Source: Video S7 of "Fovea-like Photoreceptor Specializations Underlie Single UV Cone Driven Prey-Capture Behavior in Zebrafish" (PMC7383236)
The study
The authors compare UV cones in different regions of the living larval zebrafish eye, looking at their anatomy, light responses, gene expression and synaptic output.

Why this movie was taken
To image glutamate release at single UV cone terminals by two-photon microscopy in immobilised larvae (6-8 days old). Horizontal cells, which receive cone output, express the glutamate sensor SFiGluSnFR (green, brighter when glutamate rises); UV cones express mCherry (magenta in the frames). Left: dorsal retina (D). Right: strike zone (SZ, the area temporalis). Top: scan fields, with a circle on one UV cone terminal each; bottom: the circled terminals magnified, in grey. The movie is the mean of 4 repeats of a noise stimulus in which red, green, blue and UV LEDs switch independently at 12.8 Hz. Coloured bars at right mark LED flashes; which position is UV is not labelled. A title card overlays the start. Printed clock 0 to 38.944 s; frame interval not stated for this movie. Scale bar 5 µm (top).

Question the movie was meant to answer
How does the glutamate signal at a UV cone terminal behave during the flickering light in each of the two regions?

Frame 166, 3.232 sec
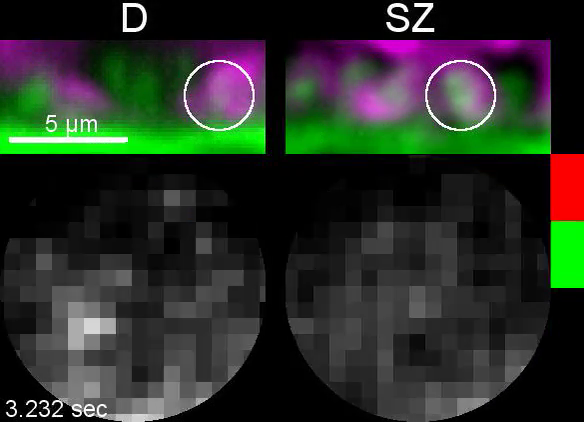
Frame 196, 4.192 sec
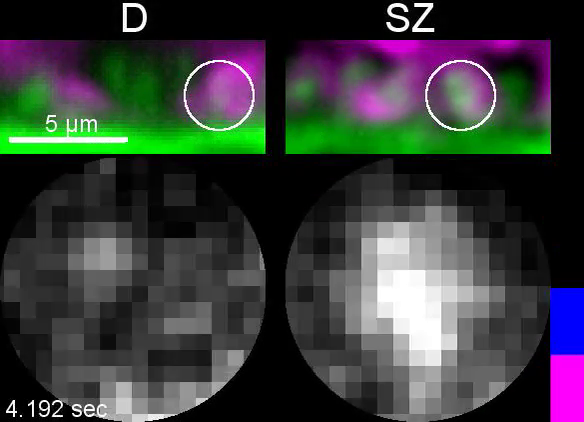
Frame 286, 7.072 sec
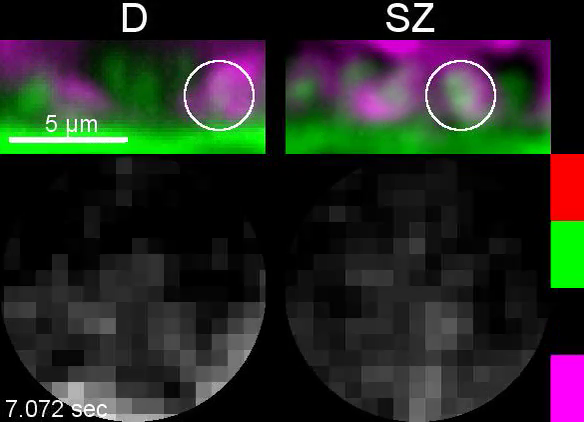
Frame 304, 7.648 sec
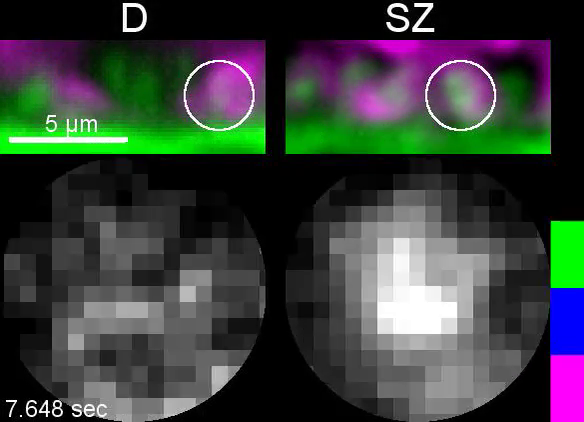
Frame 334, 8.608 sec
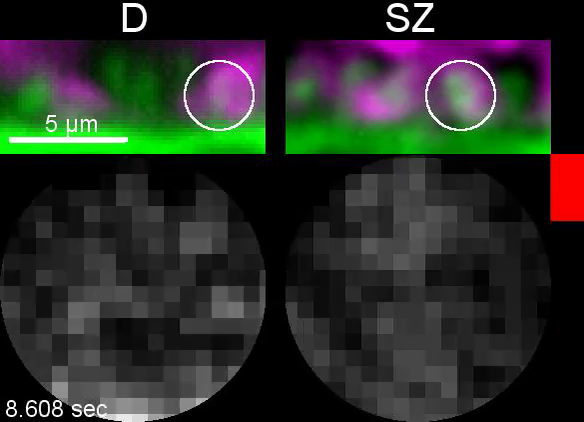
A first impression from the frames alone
Release splits into two peaks inside what looks like one unbroken UV-off period. In the notes the strike-zone SFiGluSnFR signal flares, dips within one displayed sample and flares again while the UV candidate is off at every sample from before the first flare through the dip (off 2.368-2.752 s; off at 20.704 and 20.800 s). The second flare at 20.896 s is more intense than the first. The dorsal cone likewise bursts at 34.048 s and 34.336 s with the candidate off throughout. Delayed UV suppression alone does not predict a dip during relief. Candidates are a fast ribbon pool that empties and refills, horizontal cell feedback transiently closing the cone's calcium channels, or a UV flash missed by display. The last is a serious rival: LED states last about 78 ms but views are 96 ms apart, so some states are never shown. Paired flares about 0.2-0.3 s apart recur elsewhere (0.544/0.832 s, 5.536/5.824 s, 7.648/7.936 s), which may be the stimulus or an intrinsic time scale.

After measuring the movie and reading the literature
Double glutamate peaks during UV-off, blue light involved
In one strike-zone and one dorsal zebrafish UV cone terminal, glutamate really does dip and recover while the UV lamp is off; blue light strongly lowers the dorsal signal and accounts for some of its dips, while the cause of the three strike-zone dips is unknown.

UV cones release glutamate in the dark and stop in UV light. The first reader saw release flare, dip and flare again while UV seemed to stay off, and suspected an intrinsic cycle or a missed UV flash. Limits first: one strike-zone and one dorsal terminal, means of four repeats, no LED file and no feedback block, so no mechanism is tested.

The dips are there. The strike-zone terminal falls from 204 to 129 grey levels and returns to 192 around 2.75 s, and from 180 to 131 to 201 around 20.8 s; the dorsal terminal falls from 139 to 79 and returns to 158 near 34.2 s.

The missed-flash rival could be tested. Video S6 used the same LED sequence and its kept frames fall between these. Merging them leaves no 78 ms state unseen, 25 of 499 being ambiguous. UV is off in 3 of 3 cited dips. The same test assigns 4 of 7 apparent dips to UV flashes and finds one at 2.37-2.45 s. The alignment is inferred.

At the dorsal terminal blue light lowers the signal during UV-off with the UV delay: r = -0.80, unchanged when the cited runs are left out, and beyond every shifted blue sequence. A compact model gains from blue (R2 0.470 to 0.512); a larger three-colour model does not (0.469 to 0.457). Blue timing fits the 34.24 s trough and a fall at 2.85 s, but not cleanly the 20.80 s dip. Whether the light acts on this cone, a neighbouring blue cone or through feedback is untested.

At the strike zone blue has no effect at that delay (r = 0.06). In 5 of 5 UV-off runs of at least 390 ms the signal is lower at 0.30-0.37 s than earlier, and then higher again, once by only 0.01 SD. Three of the five were chosen for dipping, and shorter runs do not show the pattern. A red-green-blue flash began shortly before 3 of 3 dips, but the signal rose after 2 of 7 such flashes. None of three S6 terminals dips clearly in the same windows. OFF-burst adaptation, pool dynamics, a colour effect and release noise remain open.

Figure 8H and Figure S3 already plot glutamate with two or more peaks inside a UV-dark bar, in all four zone means, without comment in passages read. A later study describes transient and sustained release with pool refilling.

So the cited dips are real and inside UV-off, but UV-off is not light-off: other colours must be modelled before calling a dip intrinsic.

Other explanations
Missed UV flash at the cited dips: about 5%. For: 25 ambiguous states, inferred alignment; it explains 4 of 7 apparent dips. Against: UV off in 3 of 3 cited dips.
Light of other colours at the strike zone: about 25%. For: a red+green+blue state began shortly before 3 of 3 cited dips; across all 7 such states late in UV-off runs the SZ signal fell after 5 and rose after 2; three-colour sum at 40 ms r = -0.43, and -0.35 to -0.36 in S6 cones (uncorrected, post hoc). Against: lag shorter than the UV delay; best blue lag p = 0.057; adding blue, green or red does not improve SZ prediction (0.582 to 0.577-0.583).
Ribbon pool emptying and refilling: about 30% as a contributor at the strike zone. For: timing from UV-off. Against: 0 of 3 S6 terminals show it clearly; only five long runs; simple depletion predicts no equal or larger second peak.
Horizontal cell feedback: about 15%; untested.
Release noise in a mean of 4 repeats: about 30%; untested without single repeats.
Display artefact or motion: about 5%; scan fields are static images, so motion cannot be checked.
These overlap and do not add to 100%.

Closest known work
Nearest, opened: PMC7383236 (source). Same data type; double peaks in UV-dark bars plotted, unexplained. PMC8318593 (opened): calcium and glutamate at UV cones; transient then sustained release at light offset, most transient dorsally, modelled with vesicle pools and refilling. Same: OFF burst and adaptation. Differs: 3 s steps; in the passages read no dip with a second peak.
Left as new: only that blue light lowers the signal at this one dorsal ROI during UV-off, not mentioned in passages read, and expected if a 415 nm LED reaches a UV or neighbouring blue cone.
Not opened, abstracts only: PMC9223732 (ribbons set cone releasable pool and replenishment, mouse); PMC3086870 (horizontal cells can raise cone release); PMC8669161 (bipolar cell spectral tuning). The search for a paper on cone spectral tuning at the first synapse did not return one I could open.

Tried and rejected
Fitting LED phase from the glutamate trace: too flat.
Reading hidden flashes from compression residue: uninformative.
Assuming exactly 12.8 Hz, where a skipped state could fall just before each dip: merged data favour 78.0 ms states and show no UV flash there.
Matching Figure 8H shading to the UV sequence: no convincing match.
Blue as the general cause in all cones: SZ r = 0.06; S6 cones -0.11, -0.24, -0.28 with no gain in prediction.
Blue as the cause of every dorsal dip: 20.80 s does not fit cleanly.
Paired flares elsewhere as an intrinsic rhythm: not tested separately.

